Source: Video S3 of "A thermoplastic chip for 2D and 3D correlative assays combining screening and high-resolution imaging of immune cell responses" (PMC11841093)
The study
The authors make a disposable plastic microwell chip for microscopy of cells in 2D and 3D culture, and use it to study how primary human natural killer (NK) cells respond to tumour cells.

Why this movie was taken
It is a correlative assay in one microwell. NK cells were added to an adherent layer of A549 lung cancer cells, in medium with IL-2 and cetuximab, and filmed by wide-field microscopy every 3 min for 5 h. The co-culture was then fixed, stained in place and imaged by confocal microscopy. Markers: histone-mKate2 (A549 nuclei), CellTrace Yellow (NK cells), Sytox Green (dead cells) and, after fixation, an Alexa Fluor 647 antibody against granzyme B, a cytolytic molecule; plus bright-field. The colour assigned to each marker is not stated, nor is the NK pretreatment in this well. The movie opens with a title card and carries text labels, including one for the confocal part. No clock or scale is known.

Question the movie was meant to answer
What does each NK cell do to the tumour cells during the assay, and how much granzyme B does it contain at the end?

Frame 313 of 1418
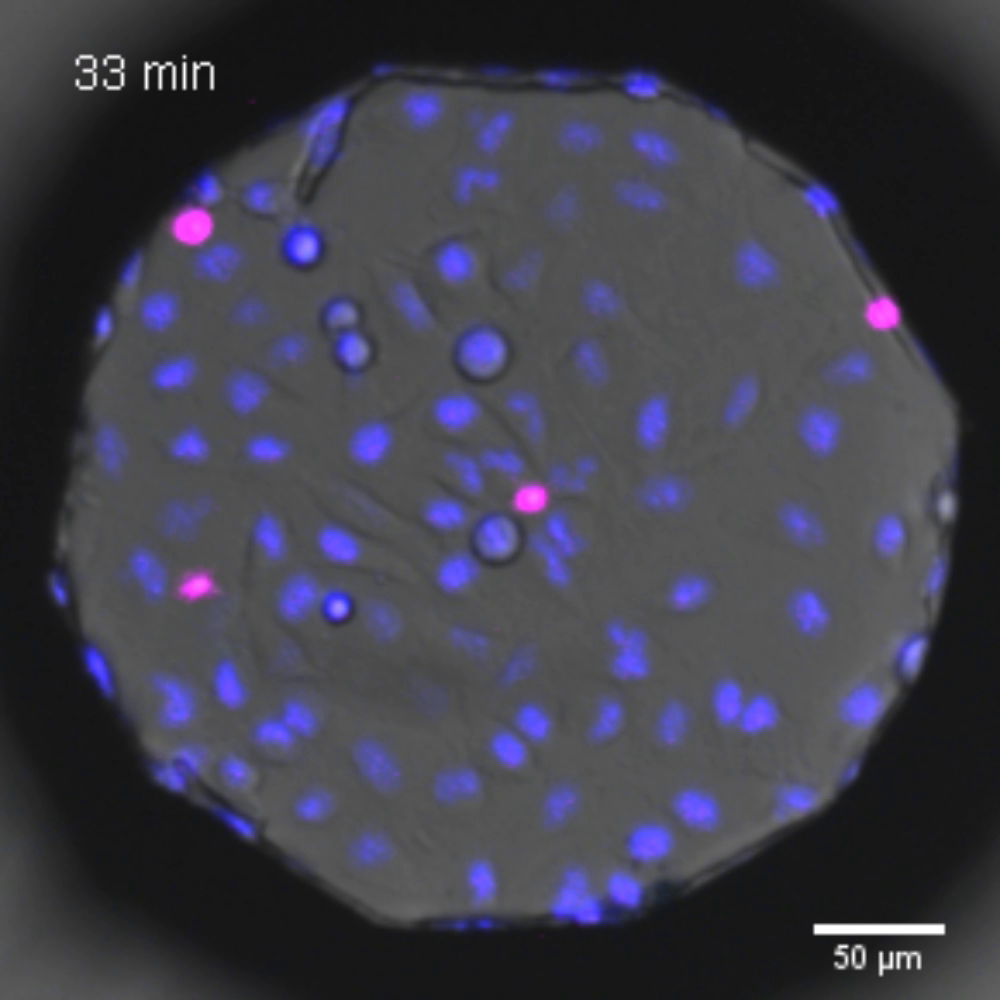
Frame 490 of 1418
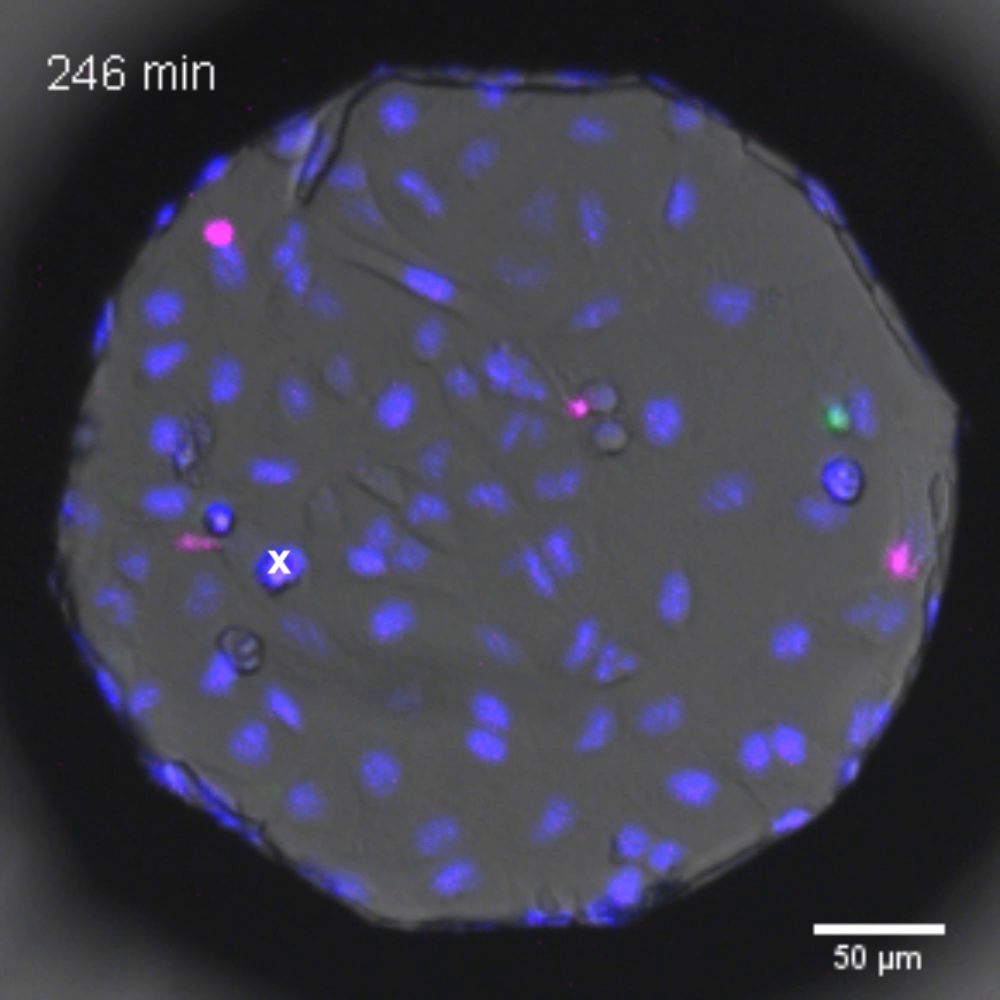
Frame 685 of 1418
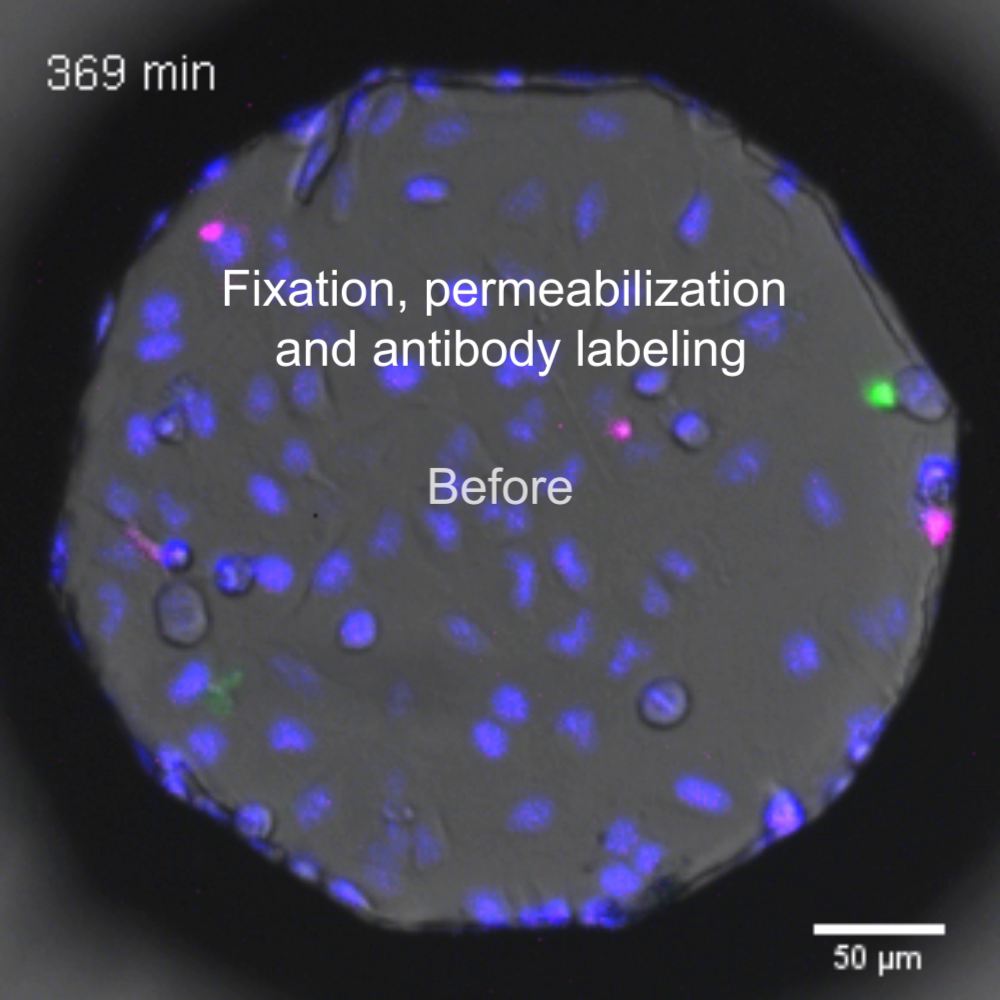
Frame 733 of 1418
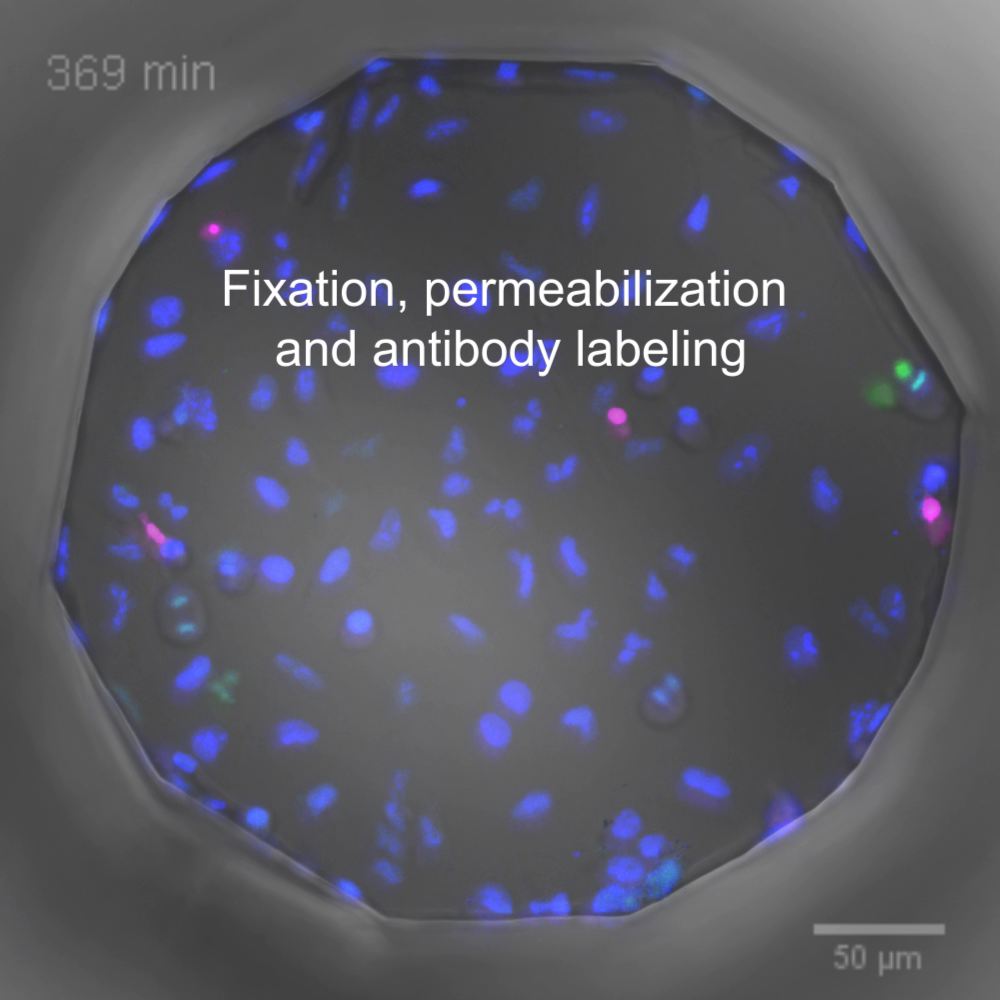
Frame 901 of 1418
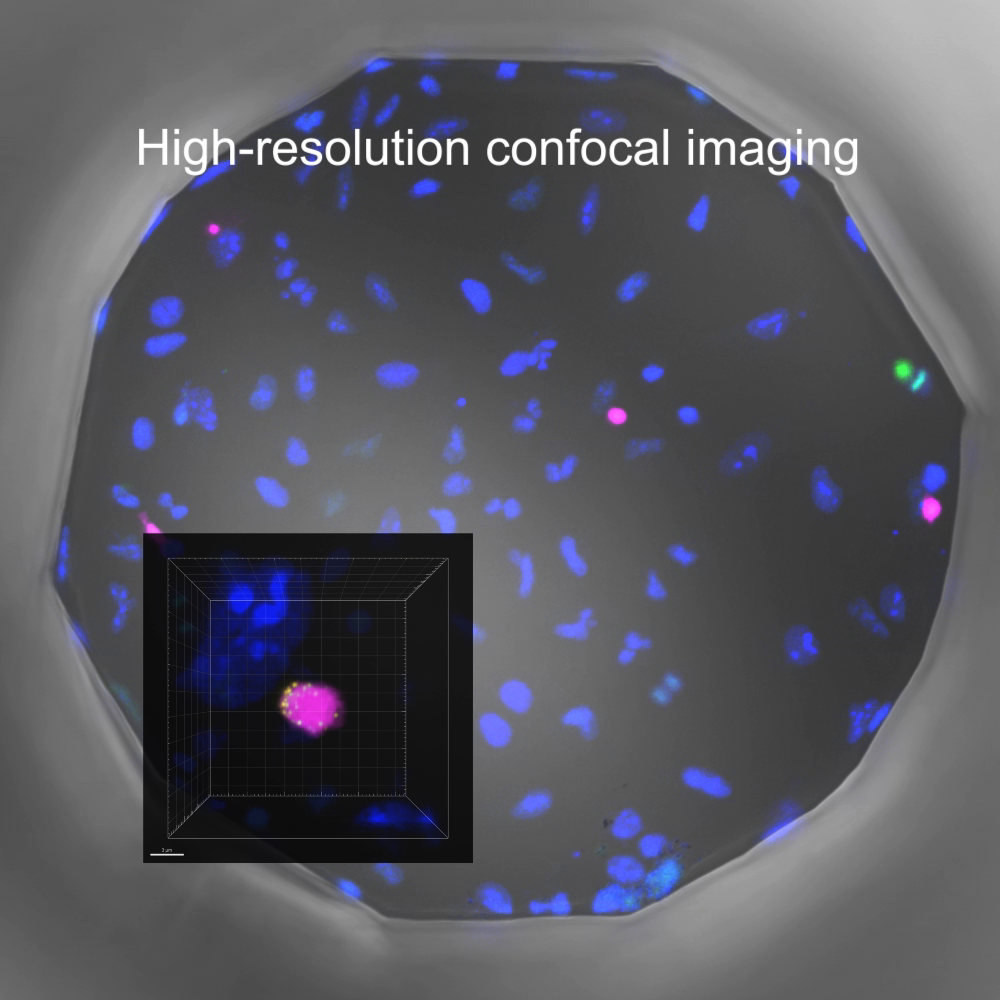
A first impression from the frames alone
Membrane failure tracks kill order: only the first victim of each killer becomes clearly Sytox-positive live. Seen: the right-hand killer's first victim is Sytox-positive from about 219 min. Its second, marked about 9 min later, stays round, keeps histone-mKate2 and has no clear Sytox at 369 min. The left-hand killer's first victim turns weakly Sytox-positive from about 355 min. Its third stays round with histone signal, and its second breaks into small lobes without clear Sytox. Known: other work describes NK cells moving from granzyme B toward death-receptor killing during serial killing. Inference: later hits by the same NK cell may deliver less perforin and granzyme or use a slower route. The edge killer still holding granzyme B makes a change of route or release more interesting than depletion. With five victims, target variation could produce the same pattern.

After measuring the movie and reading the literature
Delayed dead-cell staining, no proven kill-order effect
In this movie the death dye entered 2 of 2 first victims and 0 of 3 later victims of two killer cells, but five victims watched for unequal times cannot separate kill order from chance, and another movie of the same paper shows a second victim that does take up the dye.

The decisive tests cannot be run here: there is no pathway reporter or blockade, and five victims cannot test kill order. The smallest possible p was 0.25, which is what came out.

What is seen: Sytox, a dye that enters cells with leaky membranes, appears in 2 of 2 first victims and 0 of 3 later victims of two serial killers. The right killer's first victim turns green at 219 min and becomes bright; its second stays at background. The left killer's first turns green at about 345 min; its second and third end at background. The left second victim had a brief unexplained rise to 8-10, below my onset level of 12.

What is inferred: the dye reports when a membrane leaks, not how the cell was hit. Here it enters 144 and 279 min after the death marks, so both first victims apparently died with sealed membranes and leaked later. Watching time then matters. The left first victim needed 279 min; the third was watched for 273 min, the second for 291. Only the right pair carries real order information, and it does point the reader's way: the second victim stayed dark 141 min longer than the first needed. Yet both rounded about 20 min after contact, which does not suggest a slower route for the second. That is one pair. Granzyme B was imaged once, at the end, so dose and depletion are untested.

The paper's other material narrows the claim. In Video S2 the featured killer's first and second victims turn green at about 42 and 60 min, so "only the first" fails. These leak soon after changing shape, which also goes against late leakage as a general rule. Its third victim blebs near 147 min and is still dark at 300, as a late change of killing mode would predict. Adding this killer gives p = 0.08, using rough delays from a clip chosen to illustrate death detection. Fig 4D likewise shows two green early victims and a later blue one.

The Methods state that tumour cells did not always take up the dye in 5 h. The granule-to-death-receptor switch at the final kill is published; I read it in PMC12064871, as Prager 2019 was not available. Nothing new is shown.

Verdict: a correct observation; variable leakage cut off by the end of filming is the best explanation for this well (about 65%), and a late change of route remains open (about 20%). mmc5 and mmc6 were not opened.

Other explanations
1. Later hits use another route (granule first, death receptor last), about 20%. For: right killer's pair; Video S2's dark, blebbing last victim. Adding that killer gives p = 6/72 = 0.08, but its first two delays were entered as rough equal values (6 min, not measured precisely), and the clip was chosen by the authors to illustrate both kinds of death. Against: in this movie even first victims leak late; right V2 rounds as fast as V1 (one pair). Test needed: caspase-8/granzyme B reporters and perforin or FasL/TRAIL blockade; cannot be run here.
2. Smaller perforin/granzyme dose at later hits, about 10%, overlapping with 1. Untested: granzyme B is seen once, at the end, without a starting value, and the confocal insets show only the 0-kill and 2-kill cells.
3. Target state decides (size, adhesion, histone level, neighbours). Compatible with the leading explanation, untested. Right V1 is small and overrun by a neighbouring A549 cell from about 174 min, before dye entry; left V1 is histone-poor.
4. Right V2 is alive or mitotically arrested, about 10%. For: textured, lobulated nucleus in the confocal inset; re-contacted by the NK cell from about 312 min. Against: abrupt rounding with a one-sided bleb at 84 min. Test needed: a caspase or viability marker; absent.
5. Display artefact, under 5%: negatives stay near background after the marks vanish and the same measure finds both positives. Weak dye below the display floor cannot be excluded.

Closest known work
Nearest opened: PMC12064871. It states that serial-killing NK cells use granzyme and perforin for first kills and switch to death-receptor apoptosis for the final kill, citing Prager 2019. Same idea as the finding's inference; here there is only a membrane dye. What is left as new: nothing shown; only an untested hint that dye entry might mirror that switch in cetuximab-treated A549 cultures.
PMC6719417 (Prager 2019): tried, not in the open collection; known second-hand only.
PMC11841093 (source, opened): incomplete dye uptake stated; no order analysis in what I read.
PMC8323222 (opened): primary NK cells kill epithelial targets by apoptotic or necrotic modes in variable fractions, influenced by target membrane dynamics; not by kill order in the passages read.
PMC5216932 (opened): slow FasL and rapid granule killing with cell-to-cell variability; other target cells.
PMC6092488 (opened): granzyme and caspase-8 reporters, proposes their use for serial killing.
PMC6122987 and PMC1828617: search openings only; repeated CD16 activation lowers perforin secretion, and antibodies enhance serial killing.

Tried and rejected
- Confocal frames as a later Sytox time point: rejected, permeabilised nuclei broadly turn green/cyan.
- Histone loss as a sign of death mode in left V1: rejected, histone-poor beforehand.
- Right V1's green belonging to a neighbour: the green arises at the marked body beside a separate nucleus.
- Contact-to-death delay for the left killer: cell borders too faint.
- The round body present from 0 min as a dark control: downgraded, trace up to about 10 and identity unproven.
- Permutation test as evidence against order: withdrawn, it could not have gone below 0.25.
- Third dark body near the lower killer in Video S2 (about 261 min): not attributed, the NK cell is at the well edge.

